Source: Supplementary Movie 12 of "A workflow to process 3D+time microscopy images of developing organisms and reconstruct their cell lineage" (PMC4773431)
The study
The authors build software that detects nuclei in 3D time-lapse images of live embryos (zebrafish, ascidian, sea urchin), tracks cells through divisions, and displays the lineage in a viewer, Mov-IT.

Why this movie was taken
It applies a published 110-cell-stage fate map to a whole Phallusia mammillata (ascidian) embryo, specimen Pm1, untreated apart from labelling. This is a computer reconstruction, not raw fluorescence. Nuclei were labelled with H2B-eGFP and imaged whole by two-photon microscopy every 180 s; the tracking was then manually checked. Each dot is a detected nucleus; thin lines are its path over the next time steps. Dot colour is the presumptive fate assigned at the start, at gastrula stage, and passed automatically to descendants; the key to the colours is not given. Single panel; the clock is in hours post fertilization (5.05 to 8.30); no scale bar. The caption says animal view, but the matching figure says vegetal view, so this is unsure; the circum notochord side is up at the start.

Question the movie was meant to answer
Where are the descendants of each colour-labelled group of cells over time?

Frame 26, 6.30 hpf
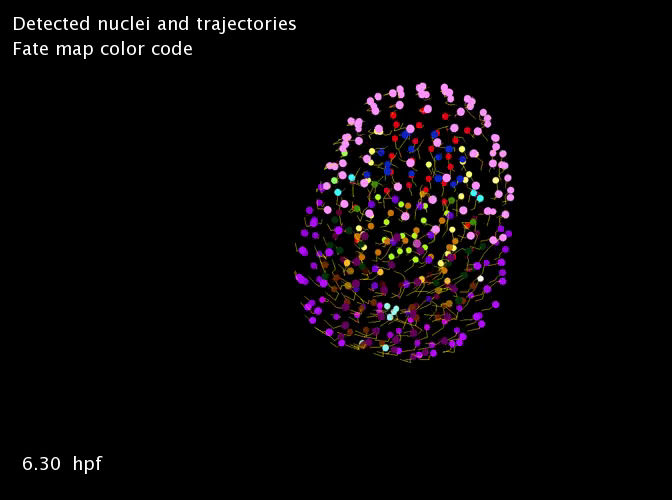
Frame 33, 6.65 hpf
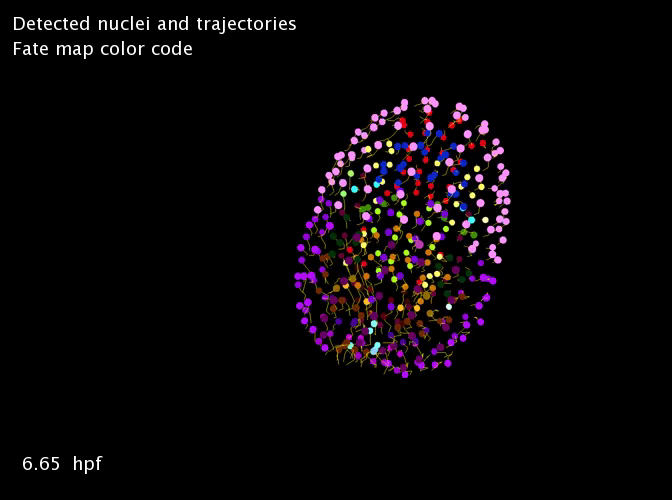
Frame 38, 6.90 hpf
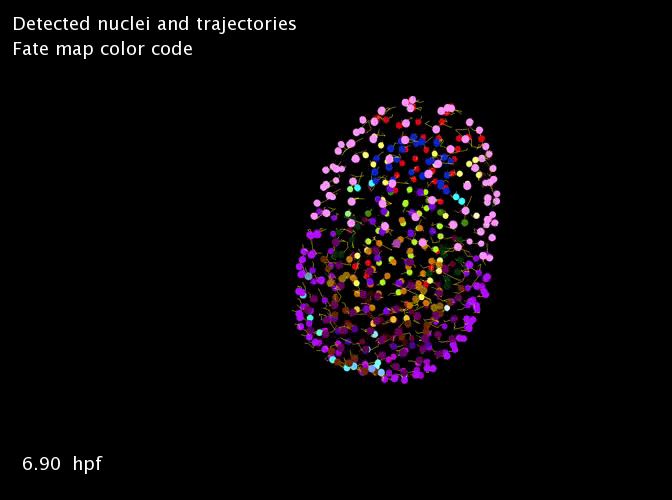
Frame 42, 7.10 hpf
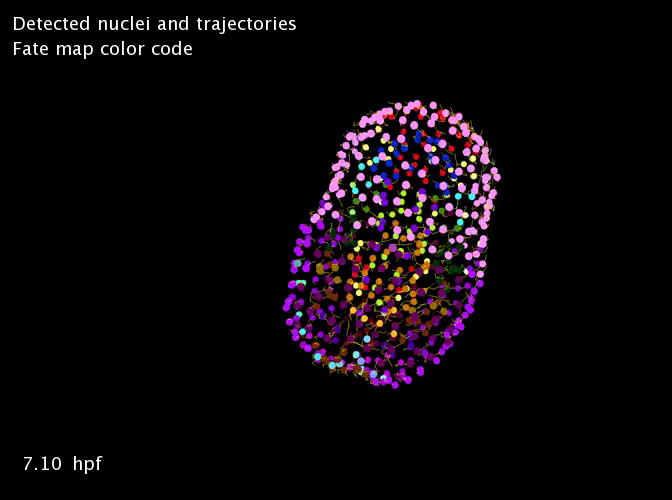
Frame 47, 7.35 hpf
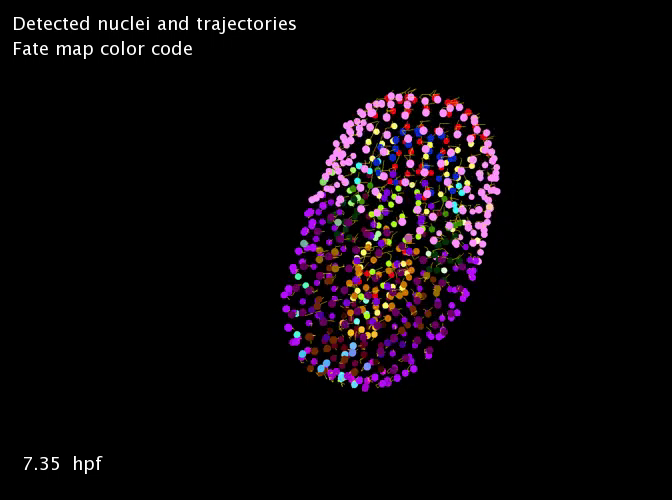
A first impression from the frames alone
An epidermal lineage border stays sharp and coincides with the trunk-tail waist. Seen: the two epidermal labels show little mixing at the outline despite repeated divisions and axis extension. The one-sided indentation near 7.10 hpf and the two-sided waist at 8.20-8.30 both lie at or close to their meeting line. Known: ascidian cells mix little in general, and epidermal lineages have regional identities. Inference: the lineage border may also be a mechanical or adhesive border that helps place the waist, instead of passively lying near it.

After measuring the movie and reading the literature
Sea squirt skin border near the future waist
In one reconstructed sea squirt embryo the skin cells marked in advance as head and tail hardly mix at the outline, and the waist forms about one to three cells to the tail side of their meeting line, which is roughly where those labels would put it and does not show that the line makes the waist.

The tests a mechanical border needs (3D distance, neighbour exchange, force markers, ablation, further embryos) cannot be run on this movie. What follows is one embryo, seen in projection.

An ascidian embryo turns from an oval neurula into a tadpole with trunk, waist and tail. The first reader saw that two epidermal labels barely mix and meet at the waist, and proposed that the line helps to place it.

Little mixing is seen: the best single cut misplaces 43 of 3,129 outline dots over 94 flank-frames, and projected neighbours are far more often alike than after shuffling. But the labels were separated from the start and ascidian clones normally stay together, so this is expected.

The coincidence is looser than stated. In 10 of 10 late flank-frames the deepest point of the waist is on the tail-label side, by about one to two nuclei on the right and one to three on the left; the side does not change with outline settings. Fig. 6d shows the same at 8.6 hpf. The notch near 7.10 hpf is not an early waist: on the left it lies two to four nuclei inside the head label in 5 of 5 frames and fades within a quarter of an hour; on the right its position is undecided. For the next half hour the border is as sharp with essentially no concavity.

The plainest explanation is partly circular. Colours were given by presumptive fate: one became trunk skin, the other tail skin, so the border has to lie near the trunk-tail junction. What shapes the junction is untested here. A paper I opened describes this hourglass in Ciona and credits differently oriented epidermal divisions, citing a 2020 study I could not open. In the raw movie, regions behind and in front of the border do divide at different times. I first thought the right side of the waist opened before the tail's division. A second measure shows condensed nuclei behind the border rising from 0.05 to 0.39 as the waist deepens, while outline nuclei shrink only from about 8.20 hpf. The measures disagree, so I withdraw that order. Internal tissue is an open rival: presumed notochord starts at nearly the same level.

The source paper shows the waist in Fig. 2g,h and border plus waist in Fig. 6d, without comment in the passages read; Supplementary Fig. 3 gives dispersion for the whole embryo only. I judge the border real, its match to the waist approximate and expected, and a mechanical role unsupported rather than disproved.

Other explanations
1. Mechanical or adhesive lineage border that places the waist (the reader's inference). Needs ablation, myosin/cadherin imaging, 3D distance: none possible here. For: sharp border within a few nuclei of the waist. Against: waist on one side of it in 10 of 10 flank-frames; border without waist in frames 48-57. A border awaiting a later force is not excluded. About 8%.
2. Internal tissue sets the waist. At frame 66 orange (presumed notochord) starts at 0.40-0.46 of length, plum has its 10% point at 0.44 and green stops at 0.40. Identities inferred from colour and position. About 35% as a contributor; compatible with the main reading.
3. Tail bending or oblique view. For: right deepens from about 8.0 and left from about 8.2 hpf, so the 2D depth is partly view-dependent. Against: both sides concave at the end; Fig. 6d (8.6 hpf) and the upright tailbud in Fig. 2g,h (8.1 hpf) show it on both sides. Partial.
4. Tracking or colour-propagation artefact. Pm1 was almost completely curated, with a few unresolved deep errors; the waist is in raw data. Under 5%.

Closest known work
Nearest opened: PMC8718802. Ciona has an hourglass trunk-tail bend from initial tailbud, Ascidiella does not; it credits the bend to different division orientation at the transition. Same structure; differs in species and has no lineage border. Left as new: only where the waist lies relative to the head/tail label line in one Phallusia embryo, and that Fig. 6d already displays.
PMC7082557 (Nakamoto and Kumano 2020): tried, not in the open collection; known here only through title and citation, so it may already contain this.
PMC4978527 (opened): nearly all Ciona epidermal cells divide along the body axis at the 11th division as the tadpole forms; no border.
PMC6457572 (opened): trunk (FoxF) and tail (Zf115, Cdx) epidermal identities set by Wnt, Hox1 at the junction; identity, not mechanics.
PMC8408944 (opened): presumptive anterior and posterior epidermis are separate expression clusters in early Ciona; no waist.
PMC7237864 (opened): no match for the epidermal terms searched.

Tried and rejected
Sharpest-bend position: unstable without a concavity, dropped. Blob size along the axis: did not resolve division domains. Outline-band nuclear area: clear at 8.25-8.30 hpf (56-57 px behind, 112-122 in front) but only 11-36 nuclei per group and noisy earlier; it missed the trunk round at 7.05 that the eye sees. Condensed-nucleus fraction recovers that round and the tail rounds, but includes internal nuclei, and it went against the claim that the waist precedes tail division. Right-side notch position at 7.15-7.20 hpf depends on outline setting. Dot counts miss hidden nuclei and were not used as cell numbers.

